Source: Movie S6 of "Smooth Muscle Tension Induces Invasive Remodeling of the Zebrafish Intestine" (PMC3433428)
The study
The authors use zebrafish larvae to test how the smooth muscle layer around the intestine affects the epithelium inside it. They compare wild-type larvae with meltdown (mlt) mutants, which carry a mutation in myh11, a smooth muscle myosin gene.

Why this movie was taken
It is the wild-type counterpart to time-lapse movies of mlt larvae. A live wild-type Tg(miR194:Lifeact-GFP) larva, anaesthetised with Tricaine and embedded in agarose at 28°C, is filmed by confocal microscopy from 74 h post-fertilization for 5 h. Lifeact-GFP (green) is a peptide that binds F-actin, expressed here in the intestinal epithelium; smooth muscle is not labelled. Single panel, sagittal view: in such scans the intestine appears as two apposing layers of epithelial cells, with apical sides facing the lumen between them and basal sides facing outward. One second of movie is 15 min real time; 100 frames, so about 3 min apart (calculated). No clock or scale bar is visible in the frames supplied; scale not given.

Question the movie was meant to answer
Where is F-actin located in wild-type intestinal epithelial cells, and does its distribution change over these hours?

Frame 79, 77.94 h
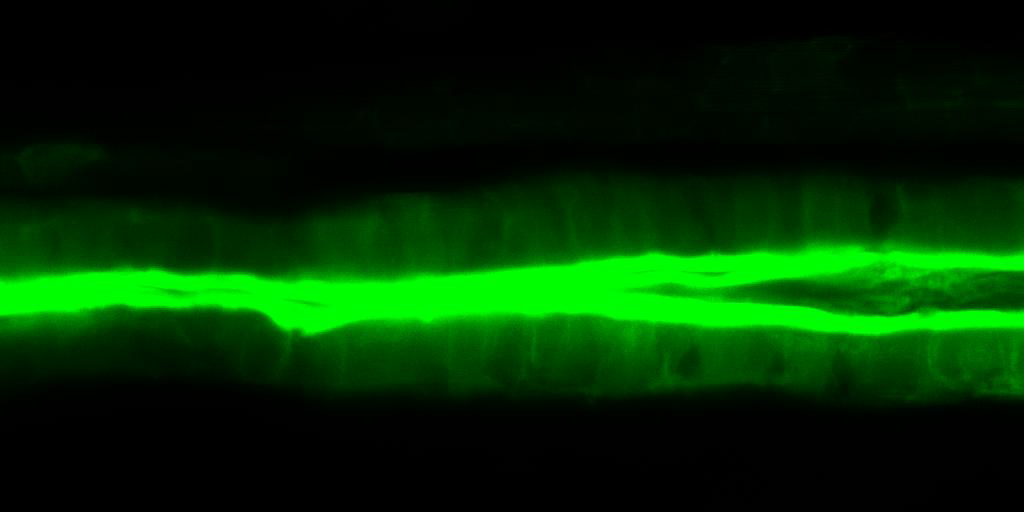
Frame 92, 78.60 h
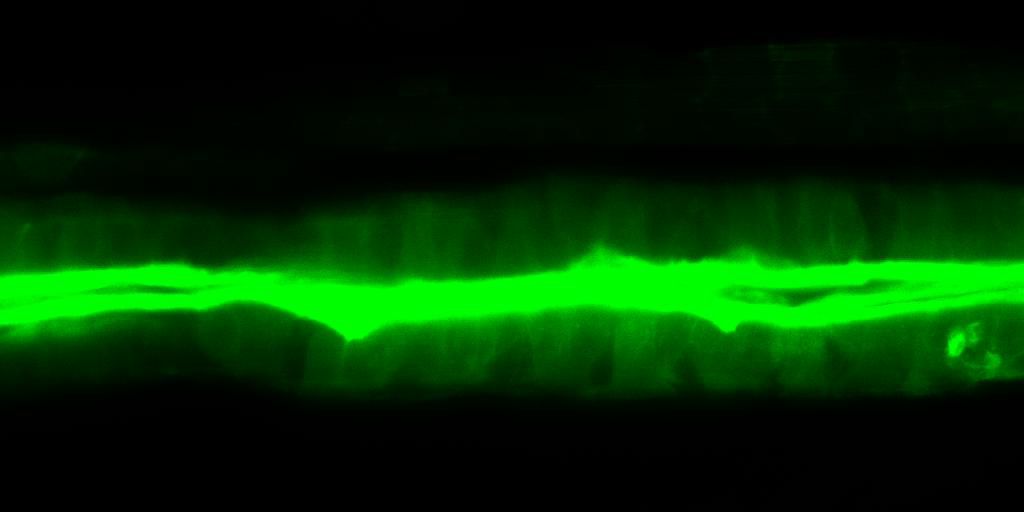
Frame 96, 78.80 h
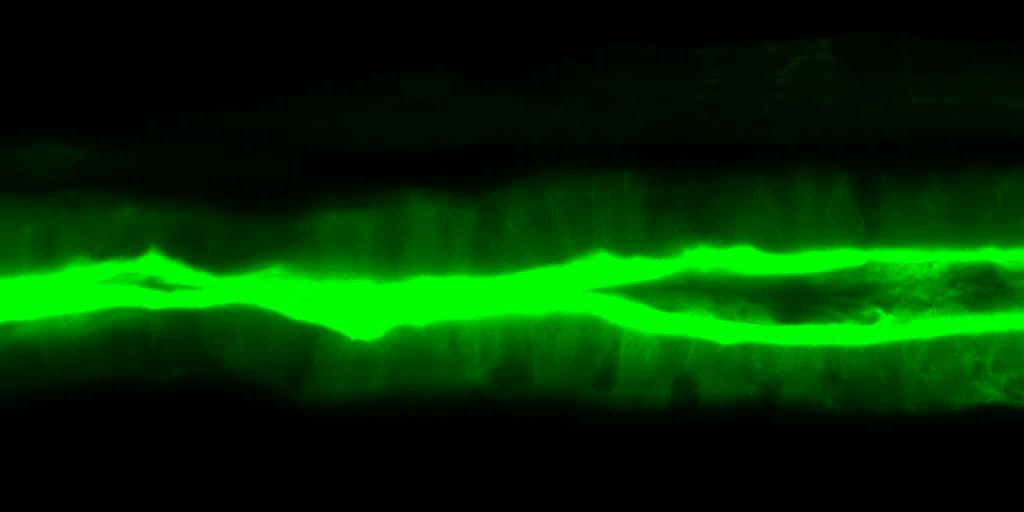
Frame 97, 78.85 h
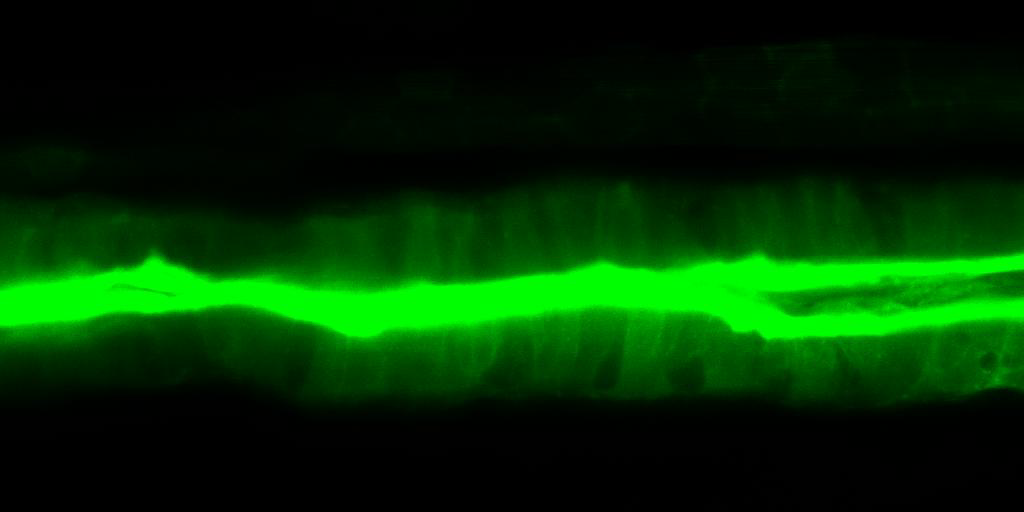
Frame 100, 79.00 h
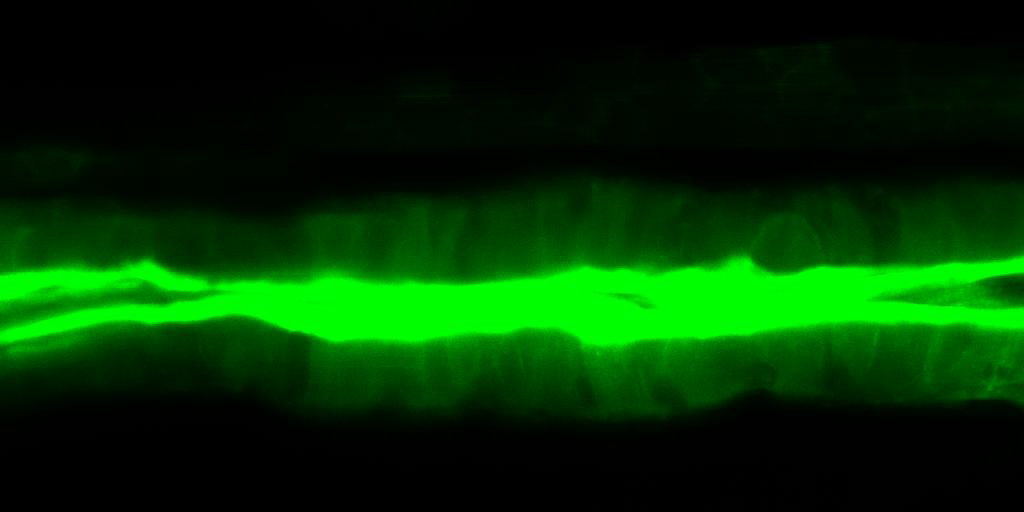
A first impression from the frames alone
Brief intense F-actin clumps appear around dark spaces away from the lumen. Seen: faint bright structure is already present near this edge at 77.99 h, a dark edged space is visible by 78.39 h, and intense ring-like clumps appear at 78.55-78.60 h. These give way to specks and outlined dark spaces. It is the brightest non-apical F-actin in the movie apart from rounded or dividing cells. Two presumed divisions occurred in this neighbourhood earlier, so death of a recent daughter is possible but lineage is not traced. Inference: an epithelial cell fragmenting or being engulfed by neighbours, a phagocyte carrying reporter, or a short wild-type version of basal actin remodelling. No crossing of the basal boundary is seen.

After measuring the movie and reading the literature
A brief actin flash inside wild-type gut lining
Once in a five-hour film of one normal zebrafish gut, a cluster of bright actin rings flared inside the cell layer for two frames (about 3 to 9 minutes) and left specks and small holes; a cell dying or being eaten by its neighbours is the likeliest cause, but nothing in the film tests that.

What this film cannot test comes first: there is no death marker, nuclear or membrane label, leukocyte label or z-stack, so cause is inferred from shape in 1 event, in 1 wild-type larva, over 2 of 100 frames.

At about 78.55 h something abrupt happens inside the lower cell layer, near the right edge of the field. Beforehand a dark patch with little reporter is visible toward the basal side, and in frames 86-90 a dark space with a faint actin rim; tracking could not show these to be one object. In frame 91 three actin rings appear. One frame later there is a dense, partly saturated lump with a smaller companion. By frame 93 specks and small dark holes remain. Excess signal runs 0, 33,986, 44,518, 223, 0 over frames 90 to 94, against a median of 4 and a next-best frame of 10,331, a rounded cell. The first reader's observation stands, with two corrections: the faint line at 77.99 h had recurred since about 76.4 h, and the clump is at 63% of the depth in frame 91 but 46%, mid-layer, in frame 92.

A field-wide focus jump is unlikely: adjacent tissue correlates at 0.96-0.98 across frames 90-93, against 0.66-0.75 when the gut clearly moves. But that tissue slid 6-8 px at 90-91 and 91-92, and dimmed on one side at 91-92. A local shift through the optical plane remains about 0.2 likely.

The best reading is one cell dying and breaking up, perhaps engulfed by neighbours (about 0.5). The order of rim, rings, lump and holes fits. Against it, no shed body is seen, holes may be nuclei, and other dark patches in the layer show no flash. Division is less likely: nearby divisions show a large round cell and one furrow spot. An invadopodium-like protrusion is unlikely, since the clump stays 11-16 px inside the basal edge and lasts at most about 9 min, while mutant protrusions sit at the edge and persist. An unlabelled leukocyte is possible.

Repetition in wild type cannot be tested. In mutants, no strict match was found in three Lifeact films, two of them only sampled; S3 has two loosely similar clumps.

The passages and Lifeact figures examined (Figures 2, 3, 4, S2) do not report it. Epithelial clearance of dying cells with actin remodelling is known in zebrafish embryos (PMC13522565) and in infected mouse gut (PMC10837083). What is left as new is one unproven case in an untreated larval gut.

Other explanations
1. Something from a neighbouring plane (rounded cell, debris, fold of apical membrane) briefly in focus. For: single plane, ~3 min sampling, field edge, 6-8 px sliding of adjacent tissue at 90-92 and dimming at 91-92. Against: adjacent tissue correlation 0.96-0.98, and the object changes form between its two frames instead of entering and leaving unchanged. About 0.2.
2. An unlabelled leukocyte pushing between cells and causing actin in the epithelium. For: dark body or bodies from about frame 80. Against: no leukocyte label; may be a nucleus. About 0.12.
3. Division. For: nearby cells round (60-65) and a furrow spot appears at frame 70 (115 px). Against: no rounded mother cell just before 91, three rings not one furrow, no clean daughter pair. About 0.07.
4. Wild-type invadopodium-like protrusion. For: one ring-like cortactin/actin profile in mlt (Figure 3A-C). Against: stays 11-16 px inside the basal edge, shifts apically, lasts at most ~9 min; mlt protrusions sit on the basal edge and persist. About 0.06.
5. Compression or display fault: under 0.05.

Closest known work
Nearest opened: PMC13522565 (passages). Zebrafish embryo surface epithelium engulfs apoptotic cells; Lifeact-GFP shows F-actin remodelling on contact, with basal phagocytic cups and epithelial arms. Same: species, reporter peptide, epithelial phagocytes, basal side. Differs: early embryo, Bax-induced dying cells, not gut. What is left as new: a possible single instance in the unmanipulated larval gut, with death and engulfment unproven here.
PMC10837083 (passages): enterocytes engulf Salmonella-infected neighbours in neonatal mouse gut. Same: gut epithelium taking up its own cells. Differs: mouse, infection; no live actin flash in the passages read.
PMC7262594 (abstract only): Drosophila macrophage corpse clearance with distinct actin modes. PMC5158079 (abstract only): epithelial cells engulf extruded apoptotic cells. PMC4892660 (abstract only): other zebrafish myh11 alleles.

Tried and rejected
Field-wide focus jump: rejected by local registration, though local sliding and dimming remain. Repeated or spliced frame: frame differences of 4-5 at 91-93 are ordinary for the movie. Gain change or bleaching: wrong time scale. First detector printed nothing and is not counted; replaced by a check, whose apical-band false hits prevent a whole-field ranking and whose mlt counts were not used as a rate. Simple threshold counts in the box also rise at frames 96 and 99 (231 and 242 px); with the apical band removed frame 96 falls to 0, and frame 99 is not among the top 14. Darkest-point tracking of the dark space failed, so no migration or continuity is claimed. Lineage: cells round at 37-44 and 60-65 with a furrow at 70, but the site could not be traced back.

